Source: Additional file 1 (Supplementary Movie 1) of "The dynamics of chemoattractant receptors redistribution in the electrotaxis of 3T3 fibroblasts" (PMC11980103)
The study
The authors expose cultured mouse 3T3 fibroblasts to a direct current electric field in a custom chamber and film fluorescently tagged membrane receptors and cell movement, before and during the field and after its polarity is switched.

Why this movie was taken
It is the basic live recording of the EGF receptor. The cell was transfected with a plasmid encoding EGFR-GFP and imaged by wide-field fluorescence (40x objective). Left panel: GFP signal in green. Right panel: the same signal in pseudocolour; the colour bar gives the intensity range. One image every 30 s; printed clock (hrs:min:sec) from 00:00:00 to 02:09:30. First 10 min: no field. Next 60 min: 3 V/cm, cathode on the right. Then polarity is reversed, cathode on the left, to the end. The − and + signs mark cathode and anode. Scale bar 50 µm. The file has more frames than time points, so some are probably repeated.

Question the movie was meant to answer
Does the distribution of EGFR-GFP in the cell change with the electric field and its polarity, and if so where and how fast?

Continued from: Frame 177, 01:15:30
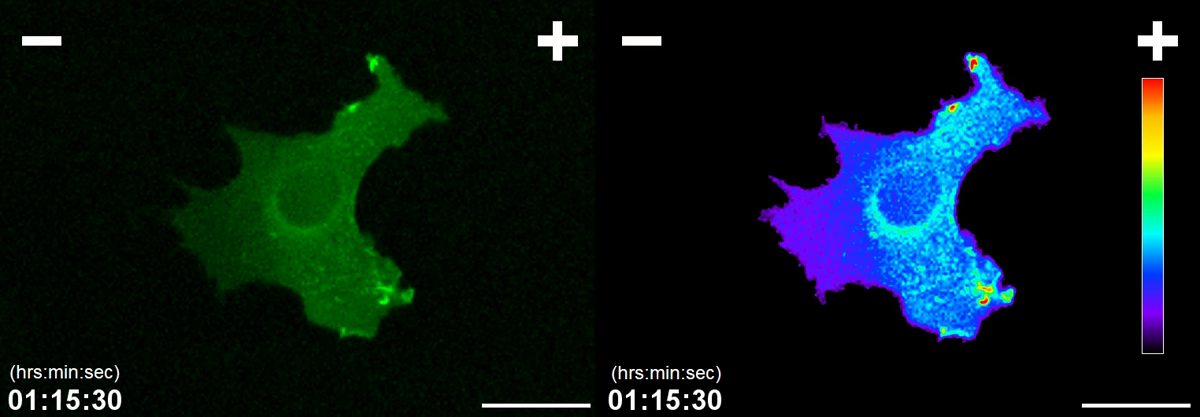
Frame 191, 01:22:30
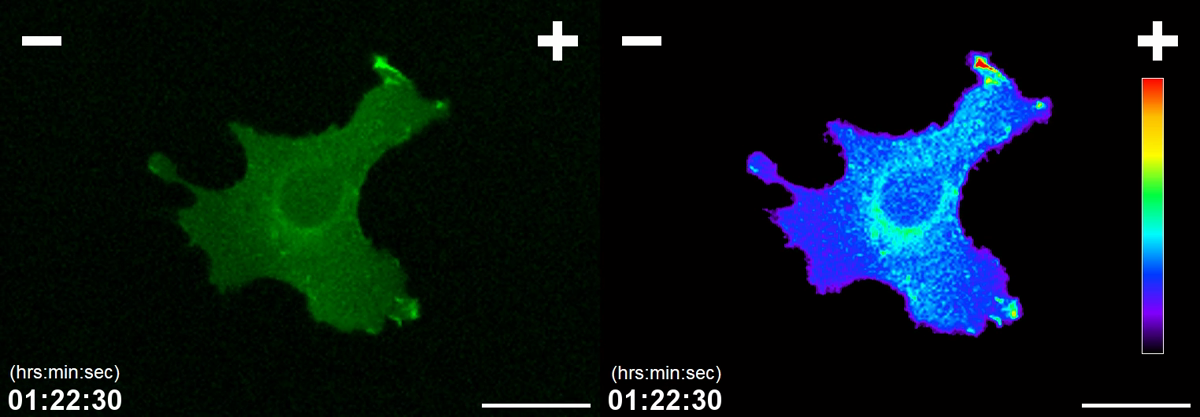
The cell has erased most of its old EGFR-GFP gradient by 12.5 minutes after reversal, but has not yet built the opposite one. The formerly receptor-poor cathodal side brightens steadily, while the anode-facing lower lobe dims; the lobe was more than twice as bright as the cathodal margin at 1:15:30 and is now about a quarter brighter. This slow, reciprocal change again favours surface receptor drifting back, helped by diffusion, over bleaching. The centre stays brightest, probably because the fixed perinuclear pool and cell thickness add signal.

The cathodal margin begins a new protrusion: a spike swells at its end by 1:18:00, then lengthens by roughly 10 µm into a thin stalk with a flattened bulb, probably a small actin-driven sheet. It starts where receptor signal is still low, so local EGFR abundance seems unnecessary for starting it.

Ruffling has still not changed sides. Nearly all bright folds lie on the lower lobe and long arm, in the half facing the anode. In the lower lobe, a large fold lines the lower margin, gathers at its cathode-facing corner by 1:19:00 and fades by 1:21:30; others flare on its anodal edge and on both arm tips. Ruffling therefore lags the field reversal while some of the old receptor excess remains. The nucleus has not moved.

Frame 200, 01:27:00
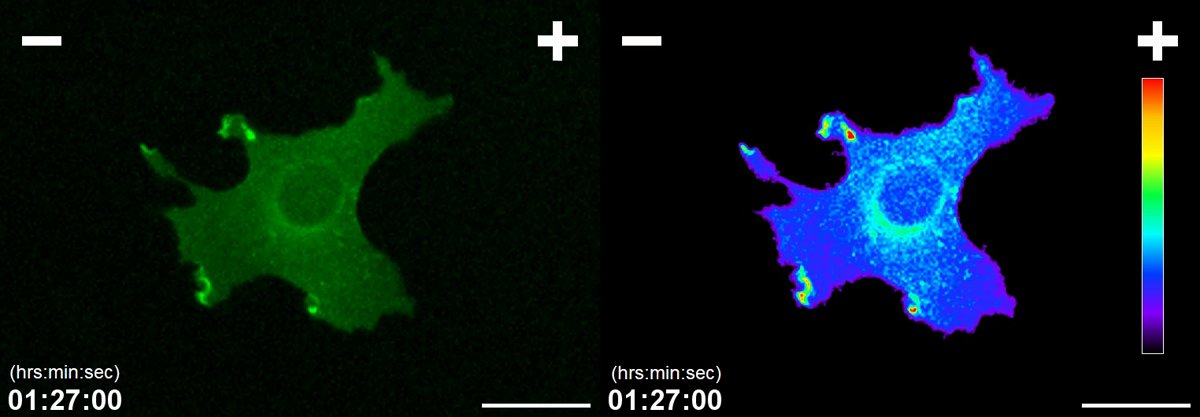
The cell has now passed the tipping point between its two polarities, about 16 minutes after reversal: diffuse EGFR becomes equal in the cathodal margin and the anodal lower lobe at about 1:25:30–1:26:00, and most of its ruffling changes sides at almost the same time. Until 1:24:00 nearly all bright folding is still in the anodal half; by 1:26:00 about three quarters is cathodal. The upper cathodal corner swells by 1:23:30, folds at 1:24:00 and carries two intense EGFR-GFP patches by 1:27:00. The lower cathodal corner and the lower lobe's cathode-facing edge raise folds from about 1:25:30. Meanwhile, folds on the long arm and the lower lobe's anodal edge shrink and are largely gone by 1:26:30. Because several sites change together, this looks like a real switch, though it must still persist.

The coincidence fits ruffling that follows even a shallow receptor bias, but one cell cannot separate that from another field-sensitive signal acting on Rac and actin with a similar delay. A strong reversed gradient seems unnecessary. The fold brightness probably reflects mainly stacked membrane.

The cathodal margin advances roughly 5 µm, while the stalk's bulb narrows to a bright tip. The nucleus and anodal edges barely move, so this is protrusion without translocation.

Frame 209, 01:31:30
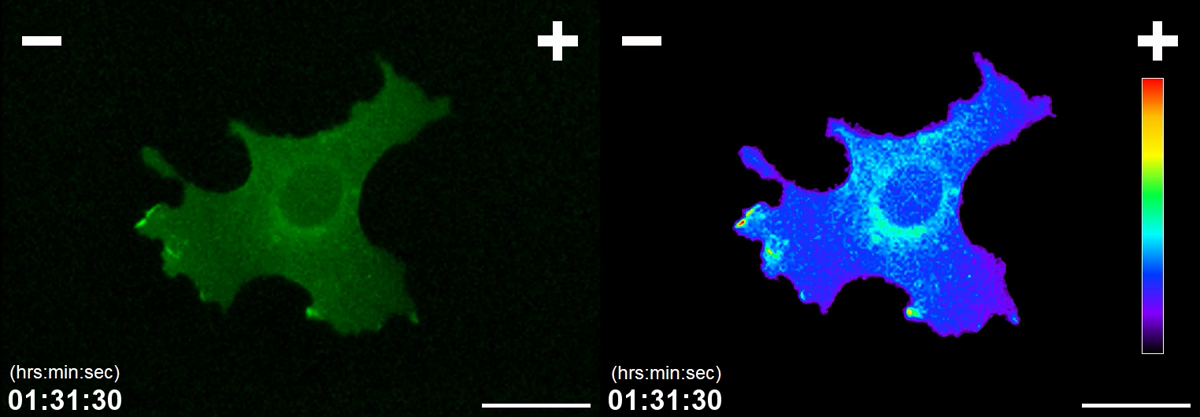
The cell is now advancing its cathodal margin between the two corners that ruffled earlier. By 1:28:30 the edge there pushes out a smooth, rounded sheet, about 7 µm in roughly a minute, consistent with fast actin-driven protrusion. The sheet folds along its rim by 1:30:00, gathers inward into an intense patch at 1:30:30 and fades, yet most of the new ground is kept, perhaps by better adhesion than in earlier spread-then-fold cycles. A spike above it broadens into a lobe with a bright tip, while both corner folds fade and the stalk's bulb loses its bright tip.

The cathodal ruffling bias noted at 1:27:00 therefore persists, although individual sites turn over within minutes. A small fold on the long arm's anodal tip lasts until about 1:30:30, so anodal activity is reduced, not absent.

The reversed EGFR-GFP gradient is starting to emerge from both ends. Diffuse signal falls by about an eighth in the anodal lobe and arm tip, and rises by a little under a tenth in the flat membrane behind the cathodal margin. With the cell's total signal unchanged, bleaching cannot explain this, and receptor drift still fits. The nucleus has not moved.

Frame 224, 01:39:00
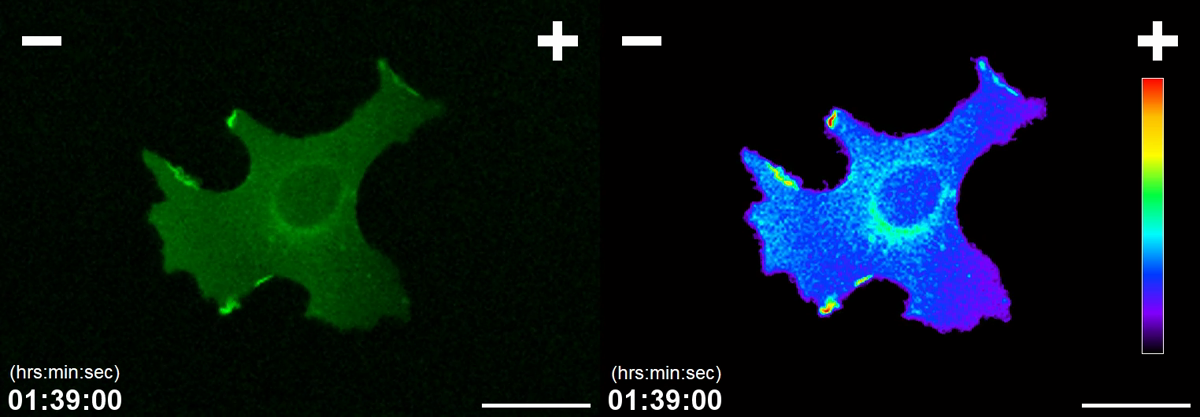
The cell has now built the opposite EGFR-GFP gradient, nearly half an hour after reversal. Diffuse receptor brightens by about a tenth across the cathodal margin and the sheet behind it between 1:31:30 and 1:39:00, even after the margin's folds have faded, while the anodal lobe and arm tip dim further; the cathodal margin is now about 1.6–1.7 times as bright as either. Cathodal gain cannot come from bleaching and again fits surface receptor drifting. The perinuclear ring keeps its place.

The cathodal side also remodels. The thin stalk widens at its base into a broad triangular lobe by 1:36:30, probably as actin fills the cleft beside it, then raises a fold about 15–18 µm long on its upper edge. The old margin folds move inward and vanish by 1:35:30, and the bright-tipped lobe withdraws a few micrometres. Ruffling shifts to the lower cathodal corner and the upper-edge spike, both intense by 1:39:00.

A thin fold still forms on the long arm's anode-facing edge. The anodal lobe loses its end spike, but the nucleus has barely moved, so polarity still precedes migration.

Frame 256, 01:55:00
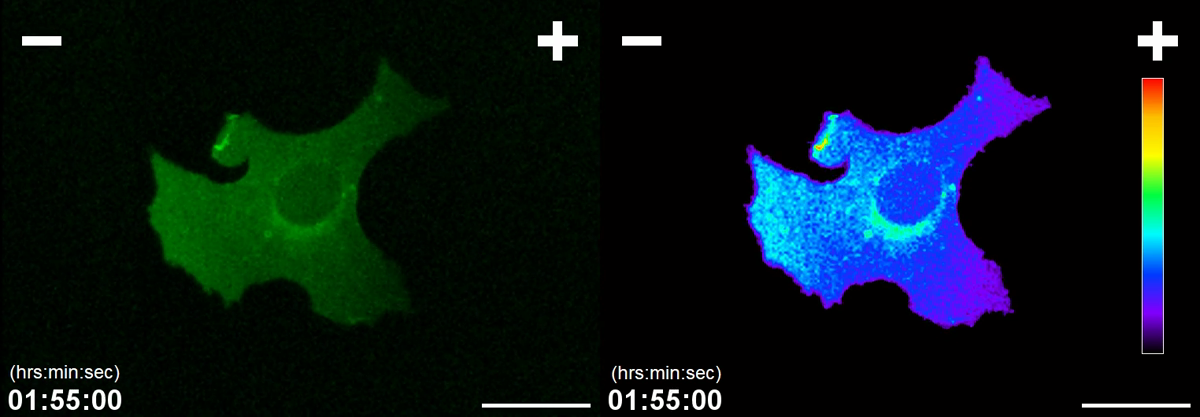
The cell is consolidating its reversed EGFR-GFP gradient. Diffuse receptor along the cathodal margin rises by about a fifth over these 16 minutes, fastest before 1:49:30 and more slowly afterward, and forms a broad dense zone there, while the anodal lobe and arm tip dim further; the margin ends about two and a half times as bright as they are. Because this margin is now smooth, stacked folds cannot explain its brightness; surface receptor, probably dragged there against back-diffusion, fits better. The perinuclear ring stays put.

Ruffling again separates from receptor density. Folds on the triangular lobe and lower corner have mostly faded by 1:41:30, and brief margin folds at 1:47:00 are gone by 1:49:30. The upper-edge spike instead keeps folding, swelling into a knob with an intense arc at 1:49:30, then hooking about 7 µm toward the cathode. Local actin or adhesion probably decides which site ruffles.

Anodal activity shrinks to a weak arm-tip spot, nearly lost by 1:52:30. The nucleus has not moved, and the main cathodal margin gains no ground, so the cell still polarises without migrating.

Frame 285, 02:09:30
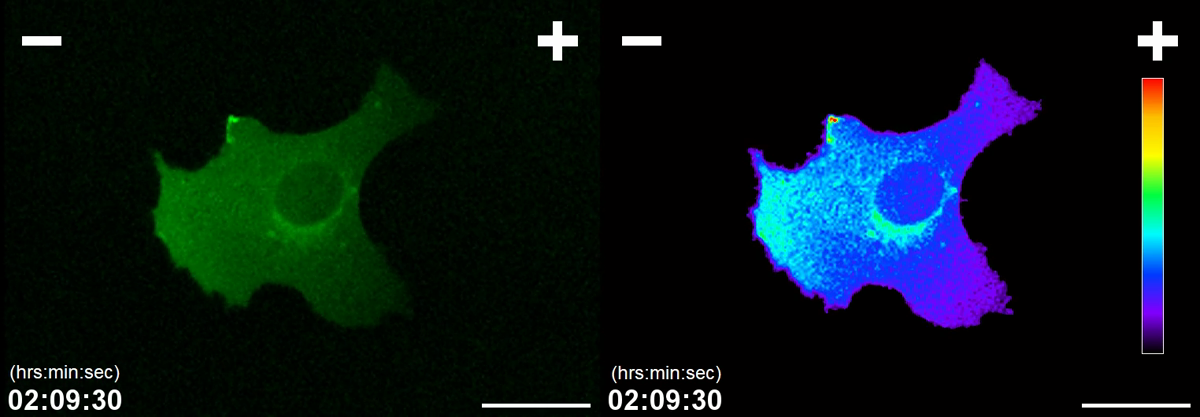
The cell ends the movie with its reversed EGFR-GFP gradient still deepening, though slowly. The cathodal margin gains only about 5% in the last 15 minutes, while the anodal lobe and arm tip lose another 15–20%. After an hour of reversed field the densest margin is about three times as bright as the anodal ends, compared with the five- to sixfold difference the cell had reached just before the reversal. The perinuclear ring keeps its place, still fitting surface receptor drift opposed by back-diffusion.

The cell also closes the cleft between the hooked knob and the main cathodal sheet. The gap narrows by 2:02:30, shortens sharply by 2:04:30 and becomes a smooth, concave edge by 2:09:30, probably as actin-driven membrane fills it. The receptor-rich margin, smooth earlier, raises an intense fold about 14 µm long at 2:02:30; this shifts along the edge and fades to small spots by 2:07:00. The knob keeps a bright tip, whereas the anodal lobe makes only a brief, weak fold.

The arm tip withdraws roughly 4 µm, but the nucleus and cathodal margin do not advance. EGFR thus ends where the cathode is, as it did under the first polarity, with the nucleus where it started.

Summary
This 3T3 fibroblast carries EGFR-GFP as a mobile surface pool and a steadier perinuclear pool, while actin continually folds its membrane into ruffles. Before the field, receptor is even from side to side, although a probable dorsal ruffle concentrates it locally from 4:30 until it collapses near 10:00. At 3 V/cm, a cathodal gradient is discernible by about 12:30 and clear by 18:00. It keeps deepening, ever more slowly, with the anodal margin relaxing over roughly 16–20 minutes; the cathodal ends level off by 45:00–50:00 at about five times the anodal signal. After reversal at 1:10:00 the gradient starts to relax within two minutes, the two sides are equal at about 1:26:00, and the opposite gradient is clear by 1:39:00 and still growing slowly at the end, at about threefold. The perinuclear ring stays put. Field-driven lateral drift opposed by diffusion probably explains this, but trafficking was not tested. Ruffling becomes biased toward each cathode, with fast turnover. The nucleus stays within about 1 µm, yet the outline shifts about 10 µm toward each cathode in turn: the anodal margin retracts late in the first exposure, and the same margin, now cathodal, advances about 15 µm between 1:22:30 and 1:31:30. The cell reshapes along the field without moving its body.

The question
Yes, for this cell: EGFR-GFP distribution follows the cathode and reverses with polarity. It goes from even (00:00:00) to cathode-rich and anode-poor (00:25:00, 00:59:00), level (1:26:00), then oppositely graded (2:09:30). The first gradient appears within about 3 minutes; reversal takes about 16 minutes to level and nearly 30 to re-form clearly. The cell's total signal stays within about 5% for two hours, so receptor is redistributed; bleaching and net synthesis are ruled out as causes. The smooth, receptor-rich margin at 1:49:30 excludes folding there. Thickness is an unlikely cause: in the study's GFP-filled 3T3 cell the cathodal extensions are dimmer than the cell body, and in earlier work TGFβ receptor showed no redistribution in 3T3 cells after 15–60 minutes at 3 V/cm [PMC11231101]. The movie answers where and how fast clearly, but one cell in wide-field, without a membrane control in the same cell, cannot separate drift from trafficking.

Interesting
1. After reversal, ruffling stays in the old receptor-rich half for about 14 minutes and changes sides at 1:24:00–1:26:00, just as the receptor crosses level. Ruffling may read a shallow EGFR bias, or both may follow another slow signal; dense edges can stay smooth, so receptor is not sufficient. Moderate confidence; one reversal. A proposed two-phase model for 3T3 cells has ion channels start the response and receptor relocation sustain it [PMC11231101]. Image EGFR with Rac and PI3K reporters across many reversals, with and without an EGFR kinase inhibitor.

2. The perinuclear ring stays put while the surrounding signal reverses, suggesting that surface receptor carries the gradient. Fairly high confidence in the pattern, moderate in the interpretation. Label surface EGFR with a non-activating extracellular tag, add ER, Golgi and endosome markers, block endocytosis, and compare a membrane dye. Changing surface charge or medium viscosity would test electro-osmotic drag.

3. Cathodal edges often spread, fold back and gain little ground (32:30–35:00), whereas the sheet at 1:28:30 keeps most of its gain. Adhesion may limit conversion of polarity into migration, since the study's GFP-filled cell does move its body about 10 µm toward the cathode in an hour. Low to moderate confidence. Image actin and paxillin by TIRF while varying fibronectin density or inhibiting myosin.

